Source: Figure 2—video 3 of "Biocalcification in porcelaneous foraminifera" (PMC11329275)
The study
The authors examine how miliolid foraminifera, single-celled marine organisms with milky calcite shells, make their shell wall. They image living Pseudolachlanella eburnea by confocal and multiphoton microscopy and examine fixed specimens by electron microscopy.

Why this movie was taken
It is part of the live imaging of the cell's contents. One living specimen, from individuals selected because they were forming a chamber, was incubated with the pH-sensitive dye LysoGlow84. Single panel with a printed colour key. Red: autofluorescence (excited at 405 nm, emission 420–490 nm), labelled carbonate pools by the authors; an organic source is not excluded. Green: chlorophyll autofluorescence of algae (excited at 633 nm). Blue-violet: acidic vesicles stained with LysoGlow84. Lilac: overlap of red and blue-violet signals. The greyscale background shows the specimen's outline. The movie comprises 37 images over 555 s (about 15 s apart); no clock is visible in the frames seen. Scale bar 15 µm. Video 4 has the same caption.

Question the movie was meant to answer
Where are the three signals in the living cell, how are they placed relative to each other, and do they change position over time?

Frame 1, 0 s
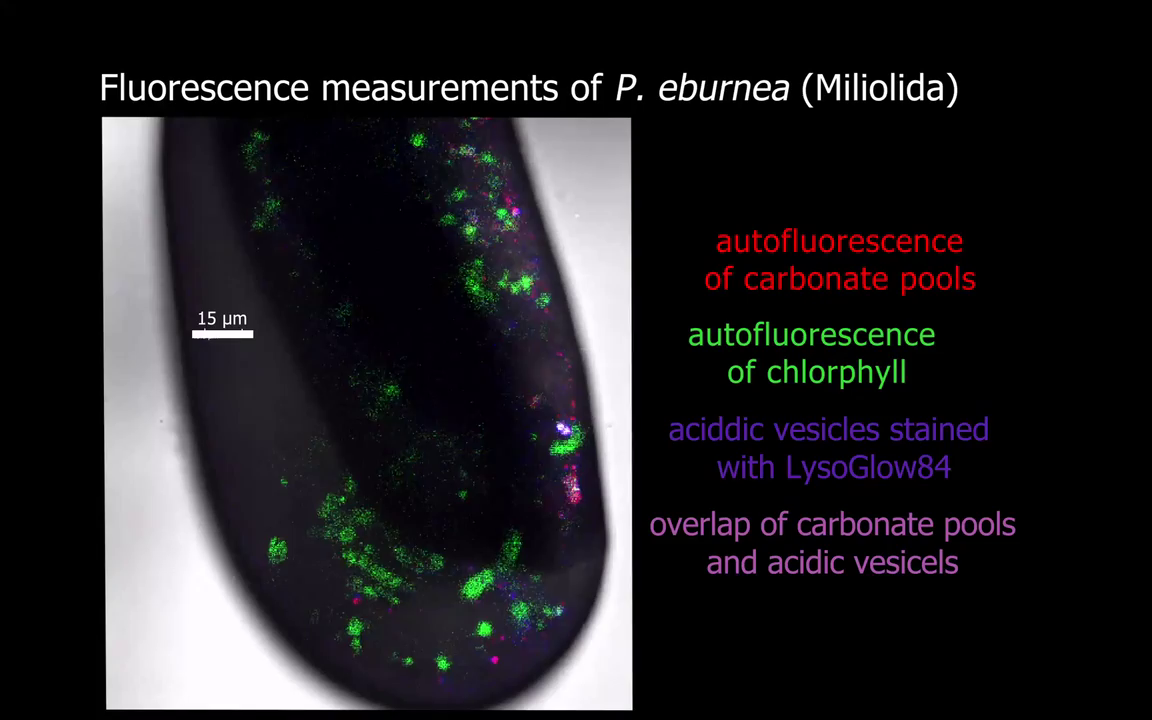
*Pseudolachlanella eburnea* is a single cell living inside a coiled, chambered, milky calcite shell. Its cytoplasm carries food, waste and vesicles along the chambers; in foraminifera generally, this traffic runs largely on microtubules. Each new chamber needs calcium and inorganic carbon, and the authors ask whether the cell handles these in internal vesicles before wall building. Acidic compartments matter because low pH favours digestion but works against carbonate precipitation, so a carbonate store would be expected to exclude LysoGlow84 or touch acidic vesicles only briefly.

At the start, chlorophyll-bearing bodies dominate, many clustered in the cytoplasm at the rounded end and along one flank. Some are rods nearly 10 µm long, probably whole algae or plastids; this frame cannot tell food from retained partners. The putative carbonate pools are mostly small, some only 1–2 µm, and concentrate along that same flank, several in a file just inside the cell's edge, with one larger aggregate. LysoGlow84 marks fewer, fainter sites, including a haze among algae at the rounded end. The two signals coincide strongly beside one flank alga, which could mean a shared compartment, stacked vesicles or autofluorescent digestive residue. The opaque shell probably hides much of the central cytoplasm. Movement cannot yet be judged.

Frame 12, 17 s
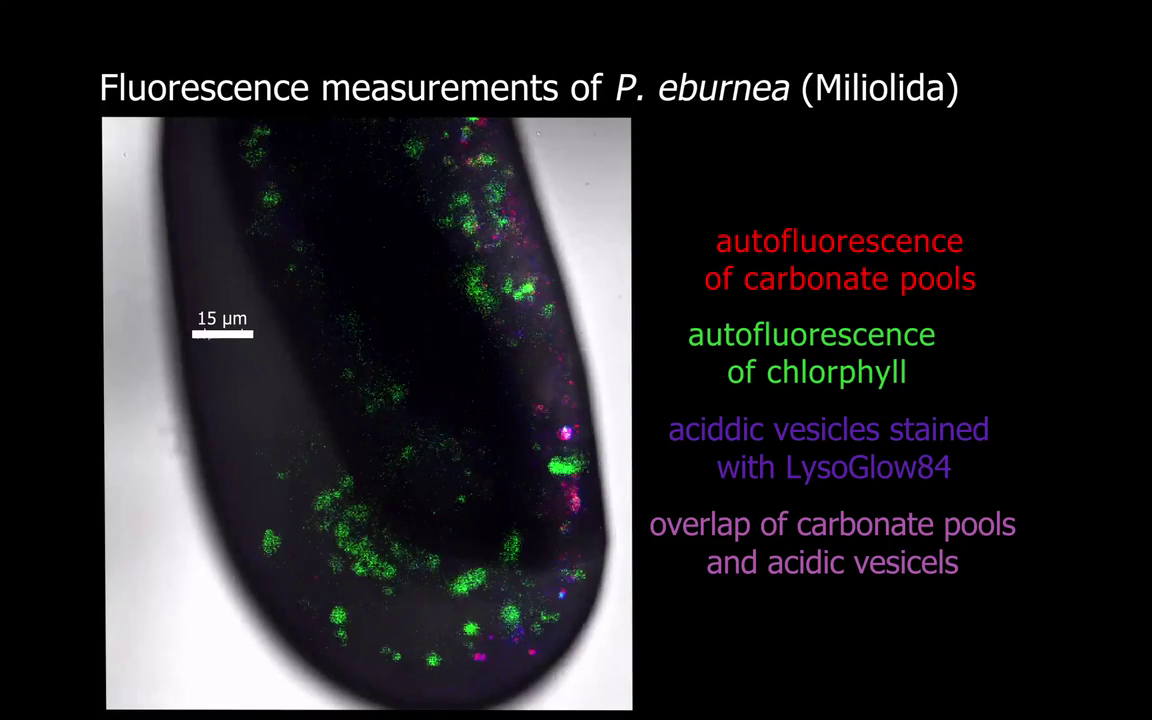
The cell is streaming its contents as a broad circulation. On the carbonate-rich flank, the alga and the aggregate beyond it have moved about 5 and 3 µm toward the rounded end. Around that end, algae and small carbonate-labelled spots shift together toward the opposite flank, where chlorophyll bodies move back up. The shell outline stays put, so the cytoplasm is moving, not the specimen. Two image steps are shown here; at the stated 15 s each, the alga averages about 0.2 µm per second, a speed that would suit motor-driven transport, though microtubules are not visible.

Neighbours travel at different rates. The flank alga has turned across the flow and pulled away from the strongly overlapping spot, which moved only about 1 µm, so the two are probably separate bodies. The spot itself keeps both carbonate and LysoGlow84 signals, making chance stacking somewhat less likely, although residue remains possible. The aggregate shows less overlap now; focus or rotation could explain that as readily as a pH change.

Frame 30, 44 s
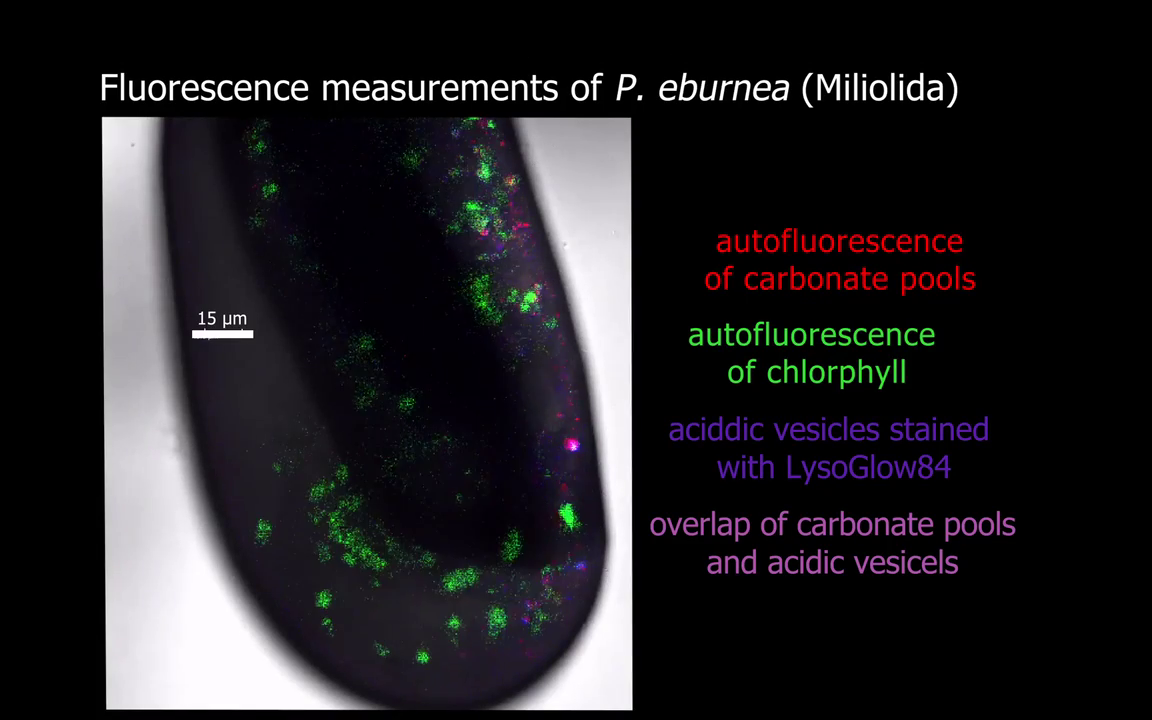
The cell keeps circulating its contents at graded speeds. On the carbonate-rich flank, the alga speeds up, covering about 12 µm and swinging from across the flow to lengthwise. The double-labelled spot follows only about 3 µm, so it is probably held more loosely by the stream, or pulled intermittently by motors. Around the rounded end, scattered outer algae advance about 3–5 µm toward the opposite flank, and the inner algal cluster and a stout rod still creep about 3 µm; only a smaller rod at the inner edge near the bend stays put, perhaps anchored or in a quieter layer. The stout rod loses about a third of its chlorophyll signal, probably by sinking out of focus or bleaching. Deeper chlorophyll bodies drift toward the rounded end, opposite to those on the adjacent flank, suggesting two-way traffic.

The carbonate-labelled aggregate loses LysoGlow84 overlap, lurches ahead and then disappears from view. Leaving the focal plane or breaking up is likelier than sudden dissolution, and neither shows its pH changed. The slow spot remains double-labelled, favouring lasting association over chance stacking, but not identifying its contents.

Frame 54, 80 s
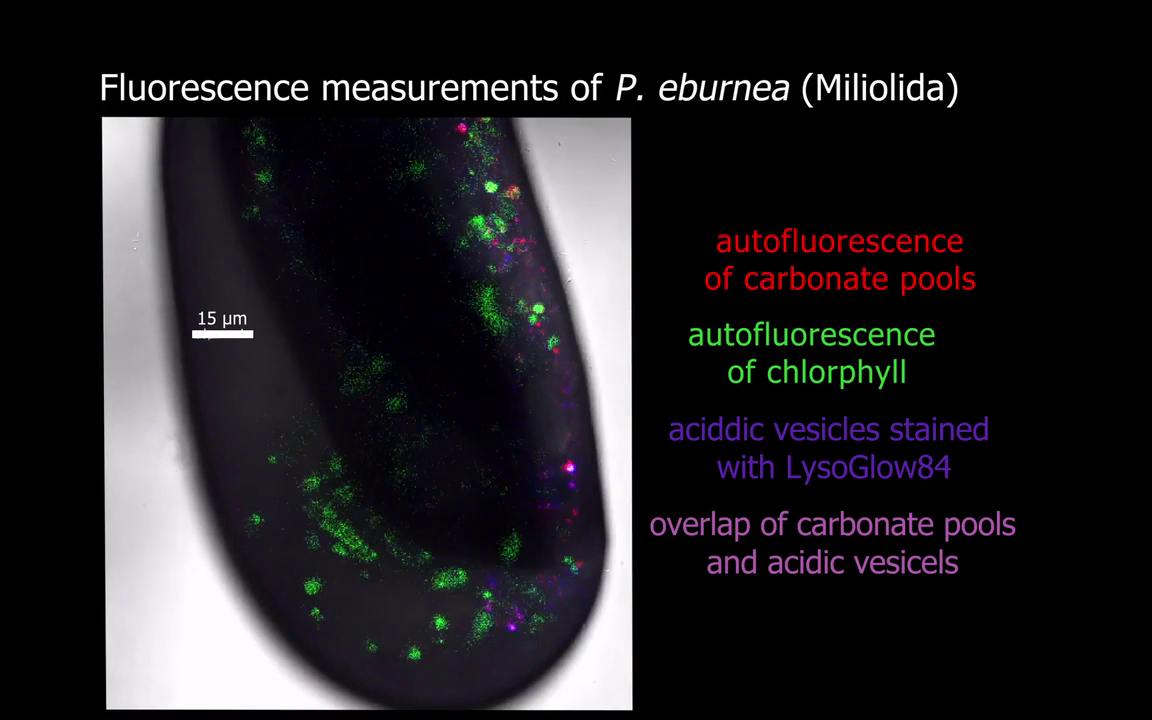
The cell keeps its contents circulating, and the double-labelled spot on the carbonate-rich flank now shows stop-and-go transport. It creeps about 1–2 µm by 68 s, then covers 4–5 µm in the last two images. That favours intermittent motor pulling or entry into a faster lane over steady drag. It keeps both signals, so the association lasts, although its contents are still unknown.

The flank alga tilts at the bend with a carbonate-labelled patch at its leading end, then mostly leaves view, probably by leaving the focal plane. At 74 s a diffuse LysoGlow84 patch several micrometres wide occupies the bend in a single image, and by 80 s it is gone. It may be a large digestive vacuole crossing the focal plane, but one brief sighting cannot show acidification.

A second double-labelled spot, at the rounded end, persists from 56 s, so such overlap is not unique. Outer algae advance about 2–5 µm and the inner cluster, at about 3 µm, nearly keeps pace, so the cytoplasm there moves as one sheet; only the small inner rod stays in place.

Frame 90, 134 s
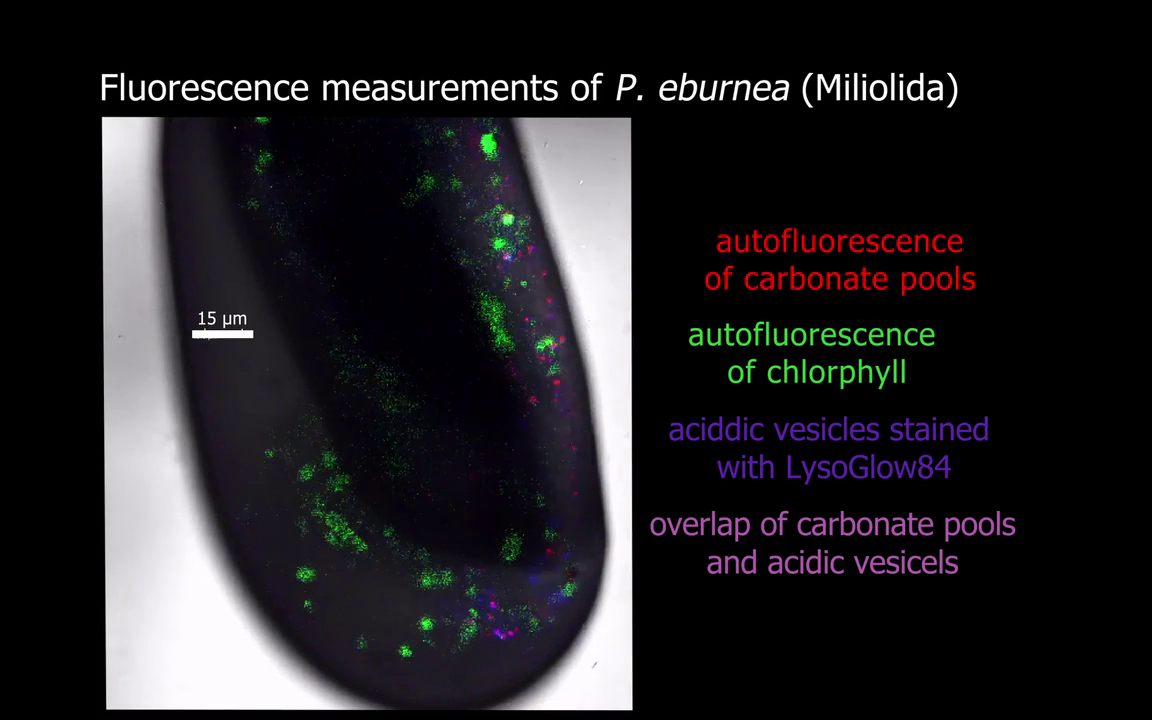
The cell keeps delivering material down the carbonate-rich flank into the rounded end. The double-labelled spot now travels steadily, about 9 µm in three image steps or 0.2 µm per second, so its earlier pauses were temporary. At 107 s it shows mainly the carbonate signal, with LysoGlow84 about 3 µm ahead of it, and by 116 s it is no longer recognisable. That weakens my reading of one lasting shared compartment: a carbonate pool and an acidic vesicle may have travelled side by side. Sequential channel scanning of a moving body could also offset the signals, so this does not show a pH change.

Behind it, small carbonate-labelled spots without obvious LysoGlow84 spread along the flank as neighbouring algae advance roughly 9 µm. A dark, non-fluorescent body, possibly dense waste or mineral, rides down the same flank to the bend with carbonate-labelled spots close beside it.

At the rounded end, LysoGlow84 signal nearly doubles in extent among chlorophyll bodies, probably because vesicles arrive or enter focus; digestion there is possible but unproven. Outer algae move 3–4 µm toward the opposite flank, while the inner rod stays put.

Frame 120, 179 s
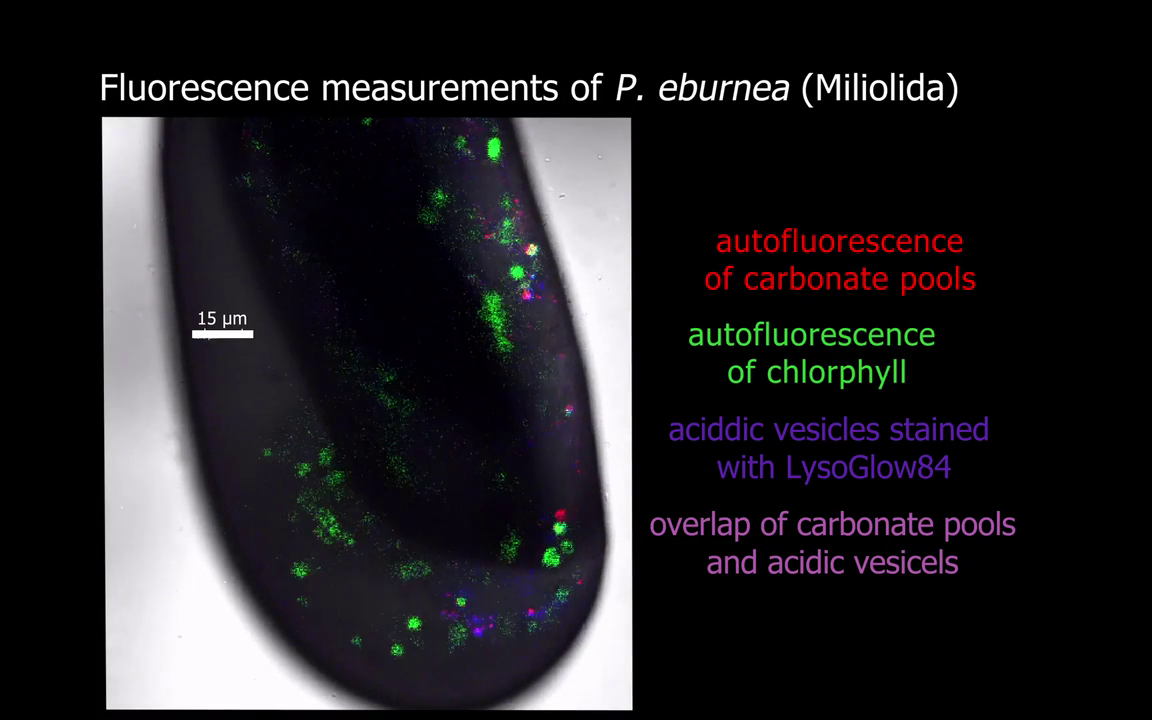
The cell now moves mixed cargo down the carbonate-rich flank as a convoy. Two algae and a small carbonate- and LysoGlow84-labelled group travel about 8–10 µm toward the rounded end, keeping roughly the same order and spacing, which suggests one stream or a shared vacuole carries them. The leading group retains both signals in close contact, and the rear alga overlaps both, possibly as food in an acidic vacuole, though stacking remains possible. A deeper elongated chlorophyll body beside them stays put, so the lanes persist.

Farther along, another alga–carbonate cluster accelerates after about 142 s and its chlorophyll signal shrinks, more likely by leaving focus than by digestion within seconds. Bright algae and a carbonate aggregate enter view at the bend by 172–179 s, probably from outside the focal plane.

At the rounded end, double-labelled spots drift toward the opposite flank and outer algae creep 1–3 µm. LysoGlow84 sites are most extensive at about 142–157 s, dip by a third near 170 s and partly recover by 179 s. Such ups and downs fit acidic vesicles moving through the focal plane better than a lasting change in acidity.

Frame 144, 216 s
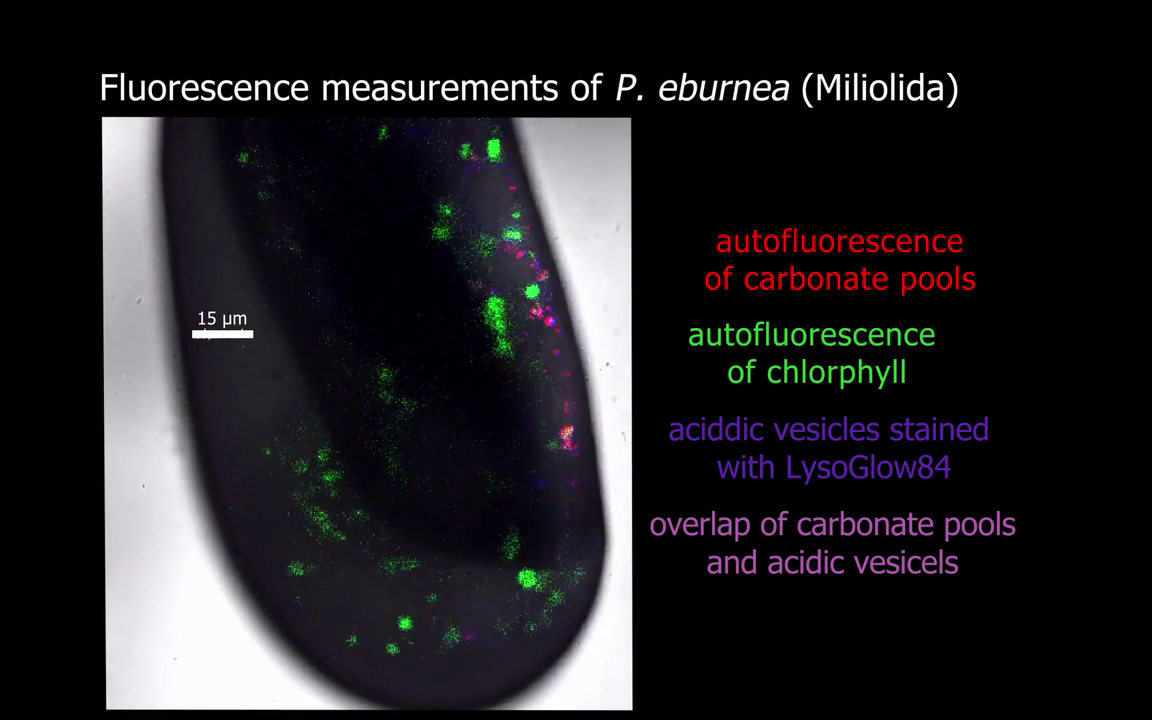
The cell keeps sending carbonate-labelled cargo down the flank, in surges. The convoy holds its order over about 6–9 µm, supporting shared transport. Its leading group stays double-labelled, while the trailing body now shows mainly carbonate signal. Farther along, an aggregate several micrometres across appears behind a chlorophyll body by 192–198 s, then advances about 6 µm by 216 s. That speed of appearance fits entry into focus better than new carbonate formation. Its chlorophyll overlap leaves digestive residue possible.

At the bend, a small bright alga with a carbonate-labelled body at its rear probably overtakes a larger alga by 192 s, covering about 16 µm in one image step while the larger one moves only 3–4 µm. It then leaves view. Motors attached to one cargo and not its neighbour would explain such a difference better than one shared stream. The deep elongated chlorophyll body barely moves.

At the rounded end, LysoGlow84 and overlap sites remain clear until 210 s, then nearly vanish by 216 s. Nearby algae stay visible and carbonate spots disappear too, so a vesicle-rich layer probably left the focal plane. Simultaneous neutralisation is less likely.

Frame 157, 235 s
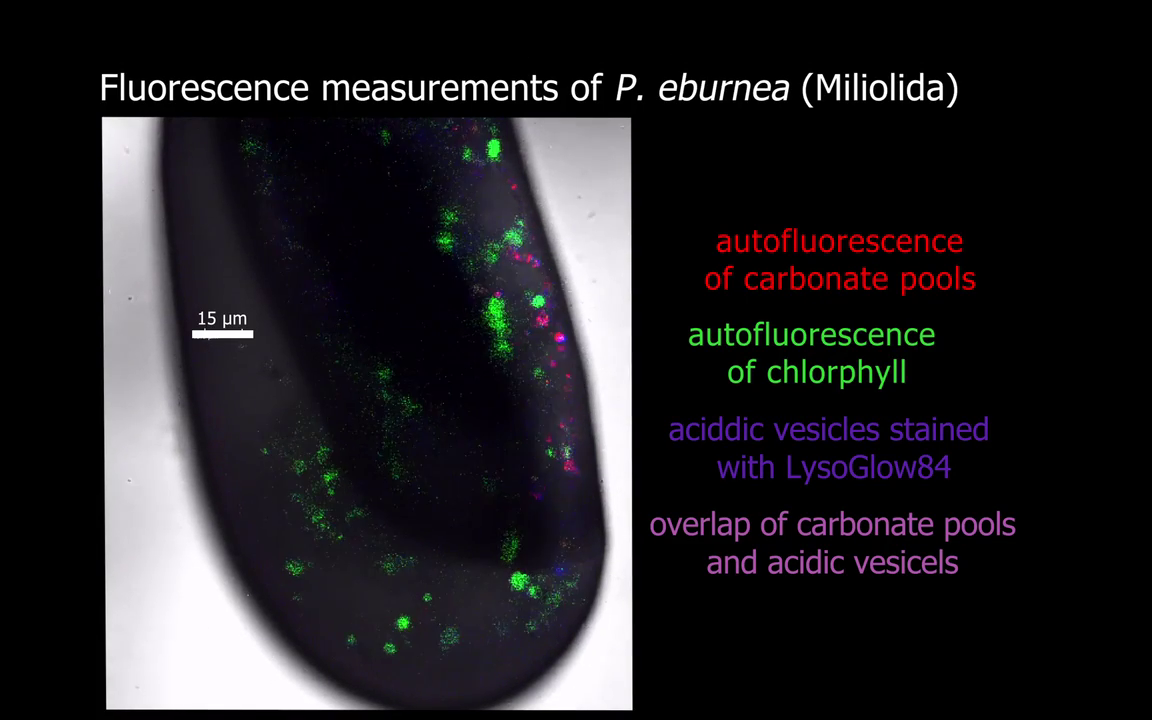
The cell keeps moving cargo down the carbonate-rich flank, but the convoy is stretching. Its leading double-labelled spot advances about 5 µm, while the carbonate-labelled group and alga behind it cover only 2–3 µm. That weakens my suggestion of one shared vacuole: these are more likely separate bodies in a common stream, each pulled or slowed differently. The leading spot still holds both signals.

Farther along, the large aggregate proves composite. Its carbonate-rich part leads by about 5 µm of travel, while the trailing part loses most of its carbonate signal, leaving a faint chlorophyll-bearing patch. Rotation, separation or loss of focus could each produce this; dissolution is not needed.

LysoGlow84 appears as a small spot ahead of the aggregate at 226 s, then dims, and a small diffuse patch emerges at the bend by 235 s, far smaller and fainter than the one at 74 s. It shows acidic material at the bend again, but is weak evidence for the same kind of compartment returning. The bend alga moves about 2 µm, but outer algae at the rounded end barely advance, so flow is currently faster on the flank.

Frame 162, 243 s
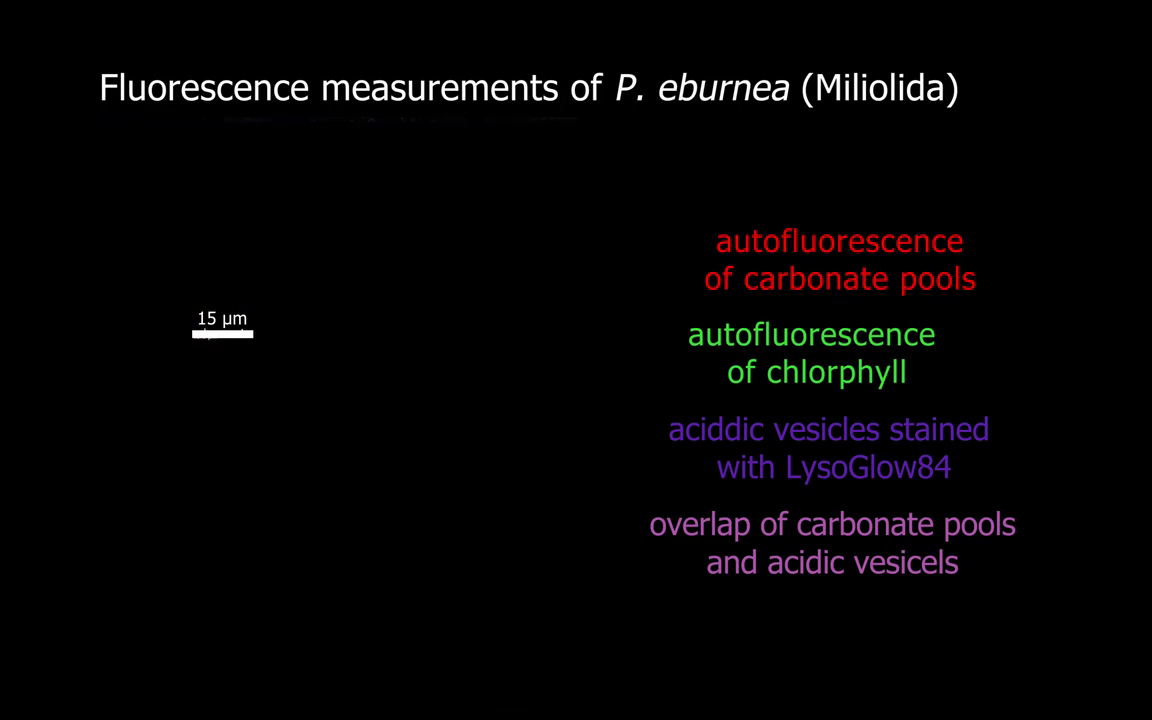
The cell's behaviour cannot be read at this moment: all three fluorescence signals and the transmitted-light outline of the shell vanish together, leaving only the printed labels. No cellular process would remove the specimen and its surroundings at once, so this is a blank frame or a break in the movie, not bleaching, neutralised acidic vesicles, dissolved carbonate pools or halted streaming.

The last informative state is therefore the one at 235 s, with carbonate-labelled bodies and algae strung along the flank and a small LysoGlow84 patch at the bend. Whether the leading spot kept both signals, or the convoy stretched further, is unknown. If the specimen returns, bodies will have to be matched afresh across the gap.

